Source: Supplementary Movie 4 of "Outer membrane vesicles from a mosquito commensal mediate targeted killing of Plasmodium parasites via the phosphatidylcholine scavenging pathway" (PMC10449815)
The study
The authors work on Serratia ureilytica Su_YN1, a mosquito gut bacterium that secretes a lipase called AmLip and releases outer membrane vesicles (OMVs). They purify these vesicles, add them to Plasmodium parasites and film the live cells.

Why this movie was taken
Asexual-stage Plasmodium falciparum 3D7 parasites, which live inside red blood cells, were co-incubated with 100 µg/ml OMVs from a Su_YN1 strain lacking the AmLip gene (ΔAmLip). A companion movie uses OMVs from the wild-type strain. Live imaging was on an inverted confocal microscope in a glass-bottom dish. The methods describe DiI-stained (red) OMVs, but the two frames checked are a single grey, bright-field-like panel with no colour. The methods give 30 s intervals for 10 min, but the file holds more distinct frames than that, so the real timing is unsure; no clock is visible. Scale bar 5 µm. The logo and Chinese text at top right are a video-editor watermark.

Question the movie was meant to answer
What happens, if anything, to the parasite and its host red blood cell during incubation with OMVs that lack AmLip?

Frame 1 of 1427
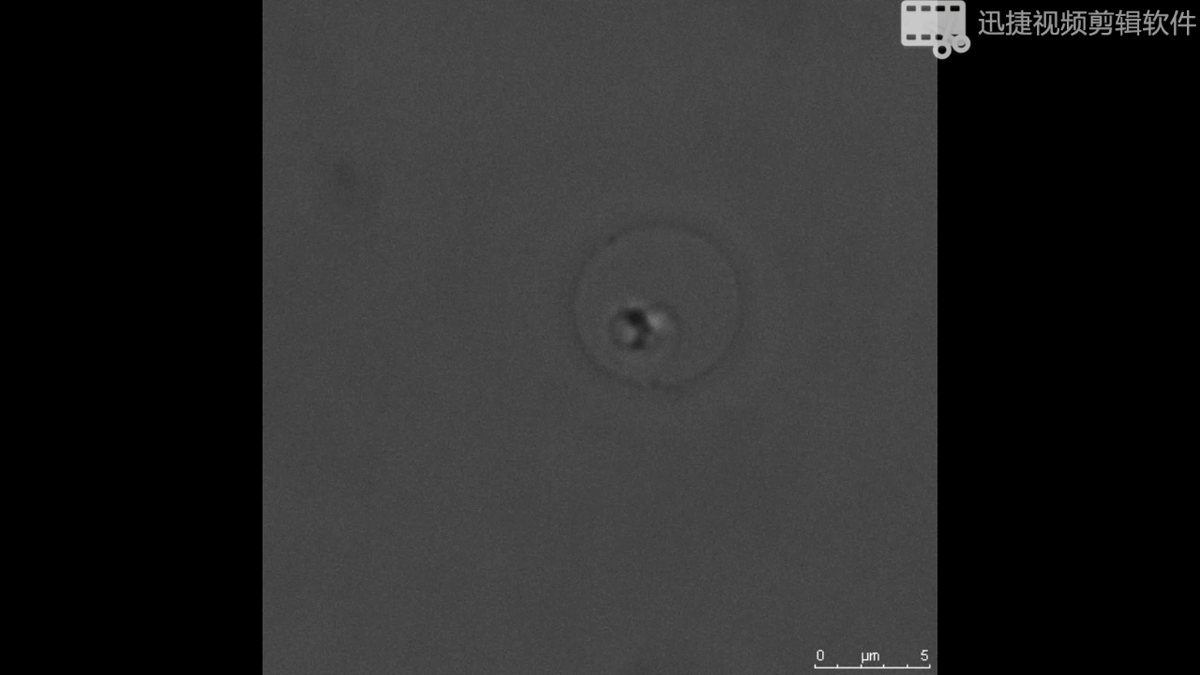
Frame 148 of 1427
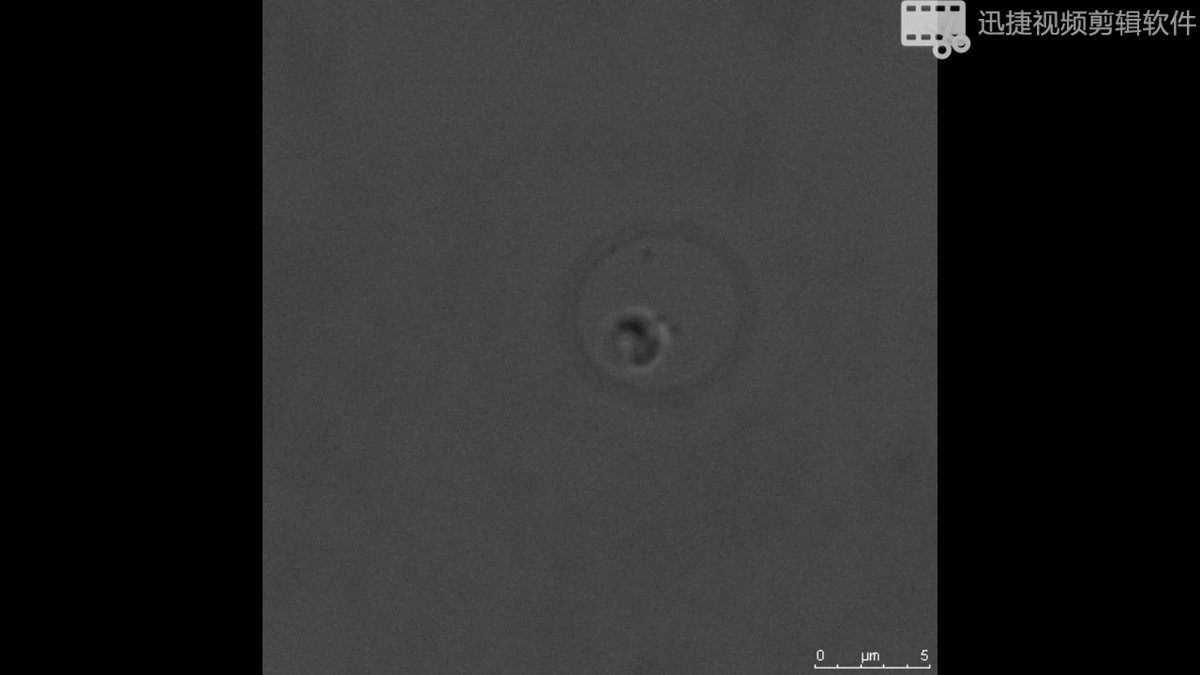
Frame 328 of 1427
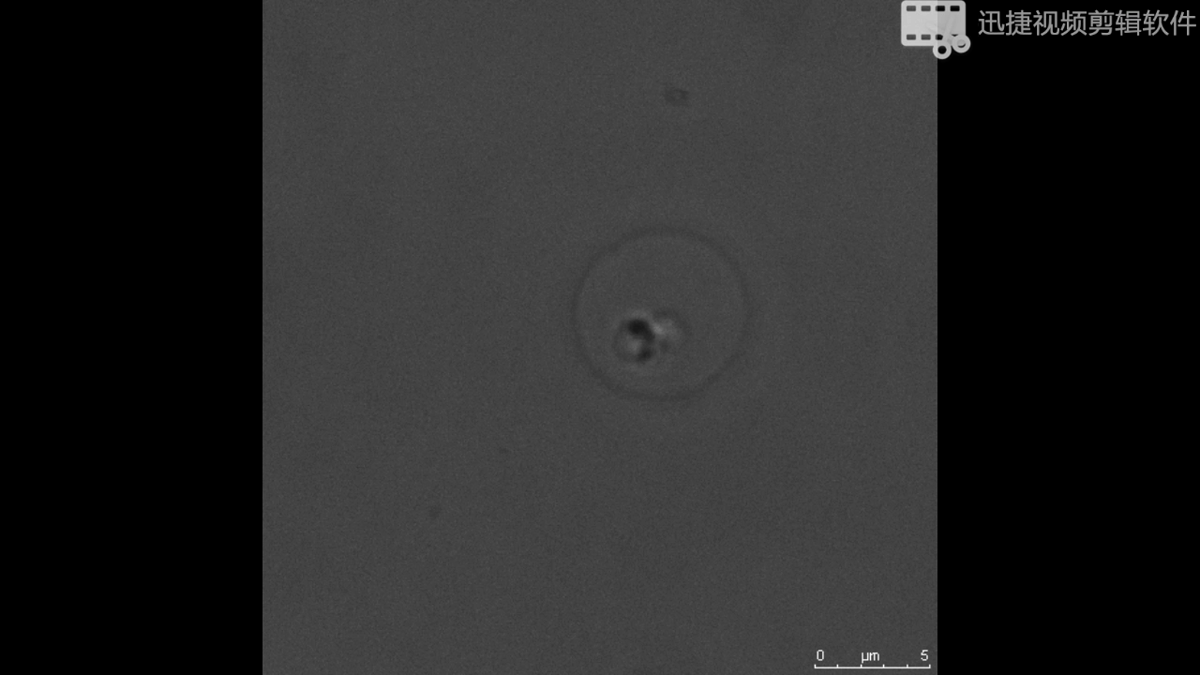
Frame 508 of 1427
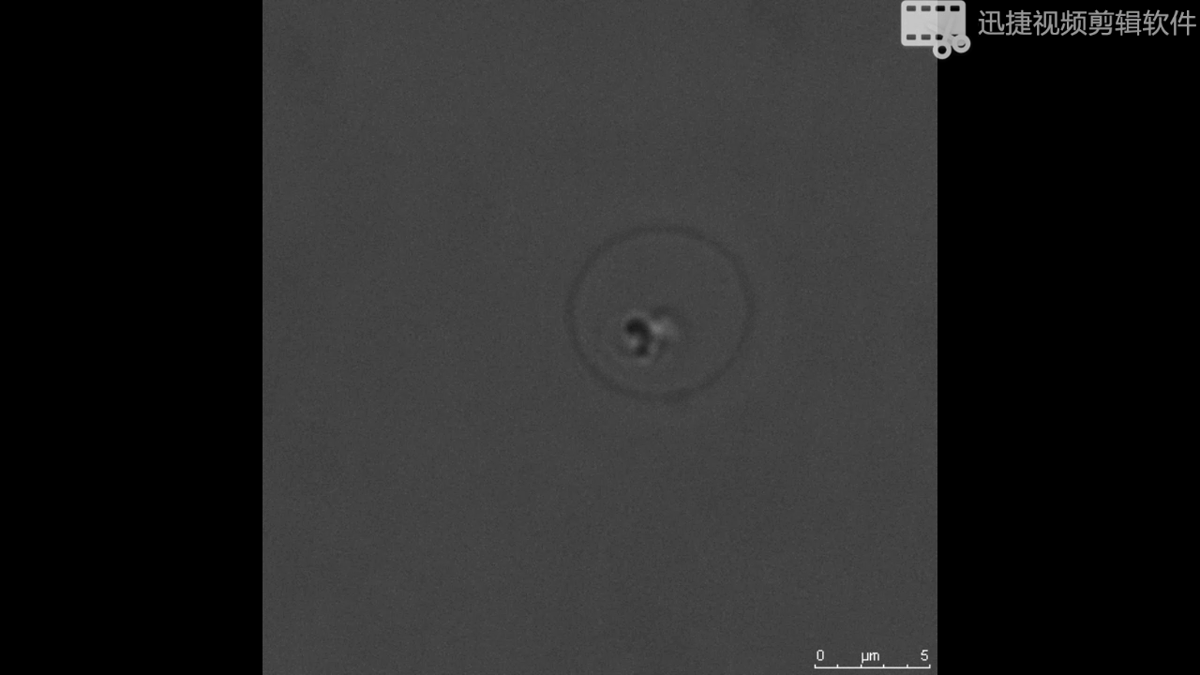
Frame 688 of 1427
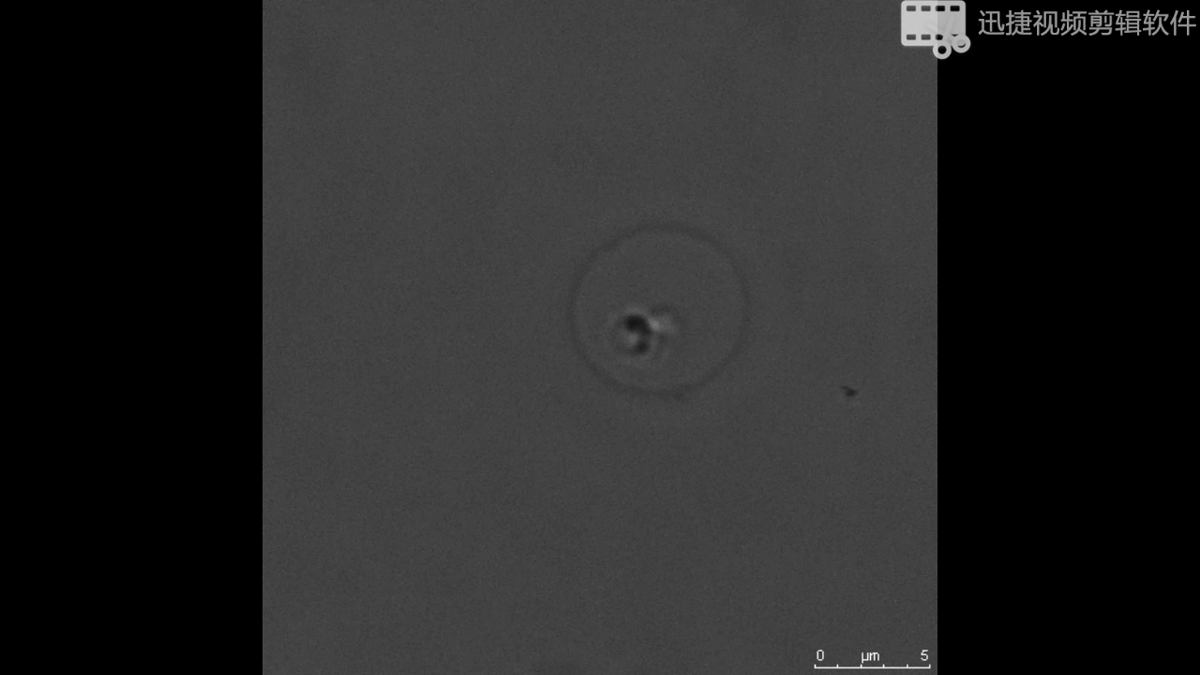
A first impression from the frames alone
The host looks like a haemoglobin-poor, rounded ghost before any visible OMV effect. Seen: from the first frame the host interior matches the medium, no dimple shows, and the rim is only a faint line, while the parasite gives strong contrast in the same optical plane. Established: an intact haemoglobin-filled red cell has a much higher refractive index than medium and normally shows clear contrast. Inference: this host may already have lost haemoglobin, through preparation or an early OMV effect before filming. If so, the film cannot test whether ΔAmLip OMVs lyse an intact red cell; it tests only whether a resealed or leaky membrane breaks up. Weak contrast in this channel is the main alternative.

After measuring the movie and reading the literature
Control film's only red cell may be empty
The single malaria-infected red blood cell in the "no lysis" control film already looks like an empty shell at the start (1 of 1 cell), whereas the two measured cells in the matching "lysis" film start slightly darker than the medium, so the two films may not start from comparable cells.

Three tests that would settle this cannot be run from the files: absorption or phase of the cell, a frame before vesicle addition, and an intact infected cell in the same field. One that could be run, repetition in Movie 3, came out partly against the first draft, which is narrowed here.

Movie 4 is the paper's live evidence that vesicles lacking AmLip do not lyse infected red cells. It shows one cell. That cell (1 of 1) has an interior never measurably darker than medium: +0.25% by local comparison, within noise, and +1.2% after flattening, slightly brighter than cell-free patches at +0.2%. Rim (-5%) and parasite (-46 to -72%) are clear in the same film. The emptiness is present at frame 1 and throughout.

Is this a normal cell in a blind channel? The authors' panels suggest not. One uninfected cell keeps dimple, thick rim and grey interior for 10 min (Supp Fig 10b). In an untreated field all arrowed cells, including ones marked parasitised, are darker than medium, while one unmarked cell is a faint outline (Supp Fig 11b). These comparisons are by eye, with possibly different settings. Haemoglobin loss is therefore inferred, at about 78%, for this cell only.

The wild-type film does not simply repeat it. Its two whole cells look pale, but both start about 1.5-1.8% darker than medium, outside the patch range. One brightens to medium level between frames 46 and 64, as its rim contrast falls and it begins to shrink; the other stays dark to frame 172. This could be residual contents leaking from one cell, or a change in its height. Either way, 0 of 2 were empty at frame 1, unlike the Movie 4 host.

What follows is limited. The two films may start from different states: an apparently empty host with ΔAmLip vesicles, hosts retaining some contrast with wild-type vesicles. Movie 4 still shows an outline that neither shrinks nor blebs, but may not test lysis of a filled cell. Fixed-cell and culture results (Fig 4a, e) are separate and not challenged.

Cause is untested. A leaky cell already present, or damage by handling or light, is favoured; a pore-former can empty a red cell in seconds (PMC5571175), and infected cells can be selectively lysed (PMC8170093), so vesicle action before frame 1 remains possible. The passages read do not discuss it. Phase or 410 nm imaging before and after addition, with a haemoglobin-release assay, would decide.

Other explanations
(1) Intact host, weak channel contrast: about 14%. For: low-contrast panel, unknown offset and wavelength. Against: rim, parasite and a 1.3-2.3% interior deficit in Movie 3 are detectable; intact cells show contrast in checks. (2) Focus at a phase null: about 4%. Against: interior not dark across focus drift. (3) Haemoglobin eaten by the parasite: about 4%. Against: small parasite; untreated cells arrowed as parasitised are dark. (4) Early lysis by cargo other than AmLip, a cause within the best explanation. For: proteomics lists a hemolysin and porins; melittin starts emptying red cells within seconds. Against: uninfected cell stays intact; Fig 4b host is pale at 0'00" with little DiI; 0 of 2 Movie 3 cells were at medium level at frame 1. For the Movie 3 brightening: leakage of residual contents, or a height/focus change of that one cell. Its rim contrast also halves (about -10/+10% to -4/+5%) and radius falls 95 to 88 px while the upper cell's interior stays dark; this excludes a uniform illumination change, not a local focus change.

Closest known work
Nearest opened: PMC8170093: granulysin, a membrane-active protein, lyses late-stage P. falciparum-infected cells, with haemoglobin release assayed. Same: infected hosts selectively vulnerable. Differs: no bacterial vesicles; haemoglobin measured. PMC5571175 (opened): 5 µM melittin starts leakage at 13 s, decay 5.4 s, volume little changed. Same: emptied red cell that keeps its outline. Differs: uninfected, phase imaging. PMC11937545 (opened): notes the large refractive index of erythrocytes; differs: methods paper. PMC2659444 (not opened, abstract): why leaky infected cells avoid early lysis. PMC10449815 (opened): source. LEFT AS NEW: only a caution about this control film, and the measured mismatch in starting state with Movie 3. Seven title/abstract searches found no paper on it.

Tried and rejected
Withdrawn: the first draft's claim that Movie 3 hosts are empty from frame 1; flattened, multi-sector measurement came out against it. The first draft's lower-cell values (-0.85, -0.67, +0.56%) used one sector. A check shows sectors differ (upper cell 0 to -3.4%, lower cell +0.8 to -2.4%), so single-sector values are weak. In Movie 4, a check gave +0.71 to +1.48% at three frames. Mis-seeded fits and poor Movie 3 fits discarded; a check returned nothing. Haemoglobin loss during Movie 4: not seen; interior never starts dark. Frozen frames: none.

